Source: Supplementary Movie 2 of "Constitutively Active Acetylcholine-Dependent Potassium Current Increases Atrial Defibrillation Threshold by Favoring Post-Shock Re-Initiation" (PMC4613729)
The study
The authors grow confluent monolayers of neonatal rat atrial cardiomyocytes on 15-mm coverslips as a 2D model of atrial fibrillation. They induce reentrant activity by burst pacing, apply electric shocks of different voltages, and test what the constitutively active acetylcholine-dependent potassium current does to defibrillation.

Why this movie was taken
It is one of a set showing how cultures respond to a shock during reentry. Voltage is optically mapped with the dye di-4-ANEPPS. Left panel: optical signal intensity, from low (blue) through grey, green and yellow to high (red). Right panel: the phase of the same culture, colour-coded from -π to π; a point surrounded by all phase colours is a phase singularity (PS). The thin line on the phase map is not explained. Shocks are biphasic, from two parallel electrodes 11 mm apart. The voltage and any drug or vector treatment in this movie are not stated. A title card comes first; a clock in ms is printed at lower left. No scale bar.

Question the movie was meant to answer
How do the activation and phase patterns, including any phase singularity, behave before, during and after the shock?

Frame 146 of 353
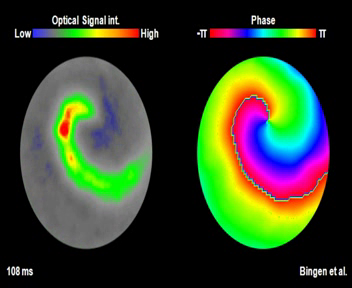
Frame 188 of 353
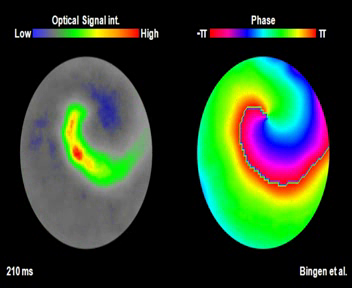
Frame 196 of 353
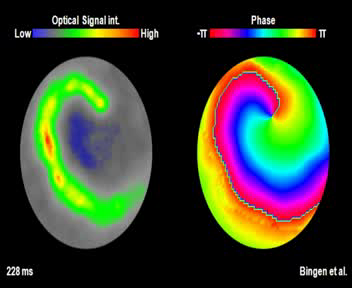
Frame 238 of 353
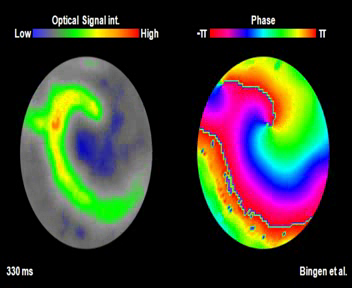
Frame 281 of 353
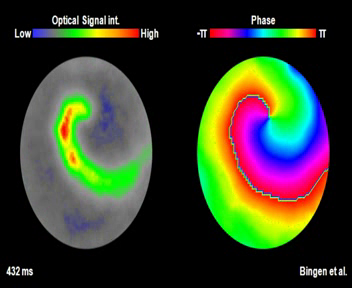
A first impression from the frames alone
The surviving pivot may be a shock-made replacement with the same rotation. Before the shock there is one singularity. Just afterwards, two of opposite rotation sit at the ends of the border between directly excited tissue and the graded, unexcited crescent. Paired singularities at such borders are what critical-point ideas of shock-induced reentry predict. The original pivot could therefore have been erased and a same-handed one created nearby. At 258 and 282 ms the pivot is slightly displaced toward the crescent, and by 300 ms it is back at its old site. Continuity fits the frames, but 6 ms sampling and unreliable phase during the shock do not exclude replacement. The two accounts imply different strategies: protecting against new pivots or erasing old ones.

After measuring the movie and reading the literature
Surviving rotor pivot: likely shifted, not replaced
In the one failed shock filmed here, the pivot of a rotating wave in a heart-cell sheet most likely survived and was pushed aside by about 1-1.5 mm for some 25 ms; a second, opposite pivot showed up 3 mm away near the dish edge, and nothing at usable resolution shows that the original was wiped out and remade.

Two decisive tests cannot be run on this video: faster raw recording across the shock, and the same shock without a pivot. A third, an optical-only track avoiding pairs that cross the shock, was run and is too noisy to decide. Everything here concerns one shock in one culture.

Before the shock a single clockwise wave turns with a period of about 55 ms. Its pivot stays within 0.75 mm of a mean position, and no step between maps exceeds 0.50 mm (n = 39).

The opposite-handed pair is there. From 258 to 276 ms the usual pivot sits at the lower end of an unfired crescent and an opposite one near the top edge, 3.1-3.3 mm away. At standard settings 0 of 38 maps up to 228 ms show an opposite singularity; a thinner edge margin adds scattered rim detections in 6. But the upper one is already on the phase map at 234-240 ms, before optical excitation at 252 ms. Movie 3 also shows an extra one before its shock. The phase panel probably uses later samples, so its order of events cannot be trusted.

The pivot moves only 0.19 mm per map at 246, 252 and 258 ms, takes one 0.9-mm step, and is back in range by 294 ms. Its displacement at 258 ms is within normal wander. Over 30 ms it moves 1.05-1.45 mm, against at most 1.16 without a shock.

Replacement requires the old pivot to meet an opposite partner or leave at the edge. At standard smoothing none comes within 3.0 mm in 13 of 13 maps from 234 to 306 ms. In Movie 1 one does, at 1.2-1.3 mm, just before the pivot vanishes; in Movie 3 the old pivots go and others appear elsewhere. Against this, light smoothing and the optical-only track both give opposite detections within 1 mm in some maps, and later extra singularities at the upper left complicate the count.

What is seen optically is that the shock fires the tissue around the crescent, and a new front then enters it from the left and curls round the same end. That the crescent is refractory and passes on the handedness is inference.

The paper says the same: Fig 3 circles one pivot throughout and draws one deflected core line, while Fig 5 breaks the line for re-initiation. It leaves the upper partner unmarked. Replacement stays possible at about 10%. What remains beyond the paper is a measured transient shift and an unmarked edge partner.

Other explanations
1) REPLACEMENT (about 10%). For: the outlying step, the shift toward the crescent, the close opposite detections at light smoothing and in the optical-only track. Against: in continuous evolution the original must meet an opposite partner or leave at the edge; neither is seen at usable smoothing, whereas in Movie 1 (1 of 1 successful shock) an opposite singularity is seen 1.2-1.3 mm from the pivot just before it vanishes. That comparison rests on one shock, and phase is equally unreliable there. Because a shock is a jump in state, 'same' and 'replaced' may not be distinguishable at 6 ms. 2) ARTEFACT in timing or place of the upper singularity (about 40%; compatible with continuity). For: it precedes optical excitation by 12-18 ms; Movie 3 likewise shows an extra singularity at the lower edge from 270 ms, before its 294-ms shock, and sharp phase edges precede the shocks of Movies 1 and 3; it lies near the mask edge and a fixed bright spot. Against: the optical crescent is real and its upper end lies there. The backward-in-time phase calculation is my inference; the algorithm was not available. 3) CRITICAL-POINT NUCLEATION at both ends (about 8%, overlaps with 1). For: opposite ends on an excited/unexcited border. Against: a pivot already lay at the lower end; no pivot-free control.

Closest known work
Nearest: PMC4613729 (opened), the source: same movie, persistence stated, core deflection drawn; it separates failed removal (34.5 V) from re-initiation (58.6 V). Left as new: only the measured size and duration of the shift and the unmarked opposite singularity, n = 1. PMC12665521 (opened, passages): singularities come in opposite pairs and boundaries must be counted; simulated AF, not shocks. PMC10013017 (opened, passages): simulated pulses scored by whether PSs remain; the passages read do not trace one pivot's identity. PMC10729946 and PMC6195347: search results only. Classical critical-point and virtual-electrode papers: known from memory and the source's discussion, not opened.

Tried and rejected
Light smoothing (0.8 px): too many false singularities in shock-free maps, but its close opposite detections are reported above. 1-px edge margin: rim false positives in 6 of 38 pre-shock maps. Optical-only delay embedding: inconclusive. Separate linear extrapolation for timing: replaced by a common-period fit. Repeated display frames: each 6-ms map is held for 2-3 video frames and was counted once. My first statement that Movie 1's charges close to 0.7-1.2 mm at 348 ms depended on smoothing; replaced by the 342-ms distance seen at all three scales.

